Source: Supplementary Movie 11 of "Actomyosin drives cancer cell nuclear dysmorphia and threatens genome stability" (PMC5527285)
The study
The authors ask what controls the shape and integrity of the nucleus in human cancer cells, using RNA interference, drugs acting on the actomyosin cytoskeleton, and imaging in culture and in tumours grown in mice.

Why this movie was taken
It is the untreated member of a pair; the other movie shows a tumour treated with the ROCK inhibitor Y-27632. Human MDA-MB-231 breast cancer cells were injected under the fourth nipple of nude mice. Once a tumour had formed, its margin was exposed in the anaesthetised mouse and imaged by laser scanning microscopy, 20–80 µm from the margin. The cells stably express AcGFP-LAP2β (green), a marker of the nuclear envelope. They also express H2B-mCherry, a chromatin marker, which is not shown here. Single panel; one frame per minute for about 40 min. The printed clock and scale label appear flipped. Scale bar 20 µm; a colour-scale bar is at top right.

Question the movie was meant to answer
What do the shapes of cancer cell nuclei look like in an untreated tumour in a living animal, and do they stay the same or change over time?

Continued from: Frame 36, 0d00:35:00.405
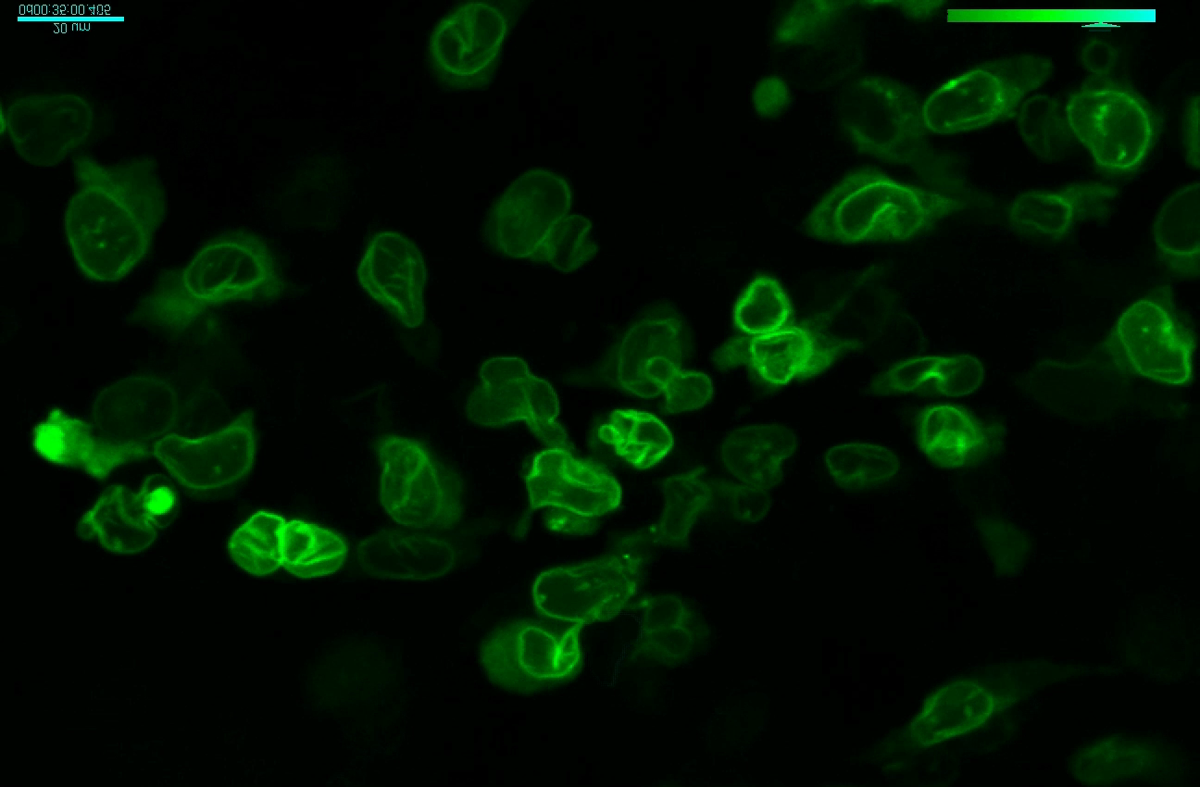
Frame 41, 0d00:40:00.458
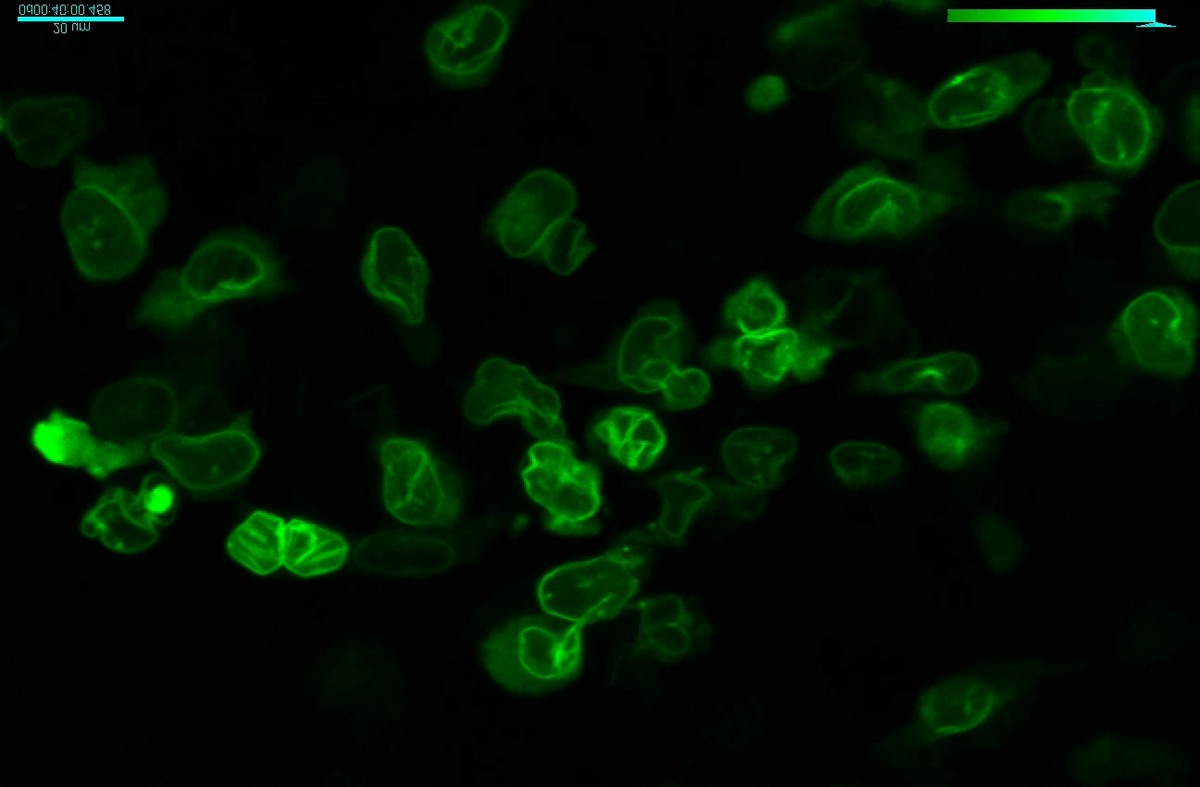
The nuclei are still being reshaped at 40 minutes and have not settled into a final form. The bent nucleus, broad and angular after its release, lengthens and narrows into a curved, lobed body with parallel folds along its underside, so its relaxation did not last. The heavily creased nucleus gradually narrows and gains indentations over about four minutes, while its crumpled neighbour becomes rounder, though LAP2β folds still cross it; its small end lobe blurs and may only be leaving the section. One partner of the pleated pair is briefly indented along its underside at 36 to 37 minutes and then recovers, its folds and loop persisting.

Focus limits the other late changes. The stacked pair and a nucleus at the far crowded edge look blurred and wrinkled or notched, and several nuclei seen earlier have left the plane. The bean-shaped nucleus again changes little.

Over the movie, then, irregular shape combines persistent folding with minute-scale, partly reversible deformation that differs between nuclei. Fluctuating actomyosin force is a likely driver, and the ROCK-inhibited tumour can test it. LAP2β outlines alone cannot show whether the envelope ruptures.

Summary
LAP2β, in the inner nuclear membrane, outlines nuclei whose lamina and chromatin resist forces from the cytoskeleton and surrounding tissue. At 0 min, nuclei near the tumour margin already range from smooth ovals to bent, lobed and deeply folded forms. Over 40 min, a subset is reshaped within minutes.

The bent nucleus becomes angular by 10 min and gains a broad shoulder and folded tail by 20. Its upper lobe is pinched to a round knob on a neck about 5 µm wide at 30, the neck reopens to about 8 µm by 35, and the nucleus then narrows into a curved, lobed body at 40. The upper nucleus of the stacked pair is rounder at 9 to 10 min, tapered and creased by 15, partly rounded again by 20, a smooth oval at 25, notched at 30 to 32 and pear-shaped by 35. The heavily creased nucleus sends out a slender protrusion from about 12 min, replaced by a broad side lobe at 27 to 28. The pleated pair keeps its outline and most of its folds, while the bean-shaped nucleus changes only slowly, becoming less elongated.

Neighbouring nuclei change independently, favouring local forces, probably fluctuating actomyosin contraction. Elastic recoil may restore shape, but in cultured cells spare lamina area lets nuclei follow the moving cell boundary with little resistance (PMC8730821). Neighbour pressure and nuclear rotation remain possible contributors.

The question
Nuclei in this untreated tumour are diverse and often irregular, and many change shape over minutes while others hold steady. The movie answers this clearly as a description: the 0 min frame shows the range of shapes, and 10, 20, 30 and 40 min show the bent nucleus and stacked pair deforming, with partial reversals resolved by the frames between. The pleated pair and bean-shaped nucleus at the same times show that rapid change is not universal.

How much each nucleus deforms is answered only partly, because one optical section cannot fully separate reshaping from rotation, and the tissue drifts until several nuclei leave focus. For the bent nucleus, the companion chromatin recording helps: its sectioned chromatin area stays within about 7% of its starting value until 35 min and is 11% lower at 40, so most of its change is probably reshaping. The cause is not tested here; that needs the Y-27632 tumour. Envelope rupture cannot be judged.

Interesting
The heavily creased nucleus forms a LAP2β-rimmed compartment beside the bent nucleus between about 16 and 26 min, and the companion recording shows a chromatin strand joining it to the main nucleus. It may be a nuclear protrusion that later widens into the side lobe, or a tethered micronucleus. Confidence that it contains chromatin is high, but the widening is a guess; z-stacks and a rupture reporter would test it.

A compact, very bright body beside one nucleus is ringed by LAP2β signal, clearly from about 4 min onward, while that nucleus becomes more indented. The cell may have engulfed a dying neighbour, which then presses on its nucleus. Confidence is low to moderate; z-stacks with membrane, lysosome and caspase markers would test it.

Several of the most folded nuclei, including the pleated and stacked pairs, are also among the brightest, although the much dimmer bent nucleus is strongly deformed too. Excess LAP2β might promote folding, or folds might simply stack more membrane into the section. The association is by eye; fold counts against expression level, and endogenous tagging, would separate these.

A thin LAP2β-bearing strand appears to run from the folded nucleus in a brightly labelled cell toward the large smooth oval beside it, from 0 to 40 min. It could be a nuclear bridge left from division, a membrane extension or chance overlap. Confidence is low; chromatin imaging of that region and z-stacks would decide.

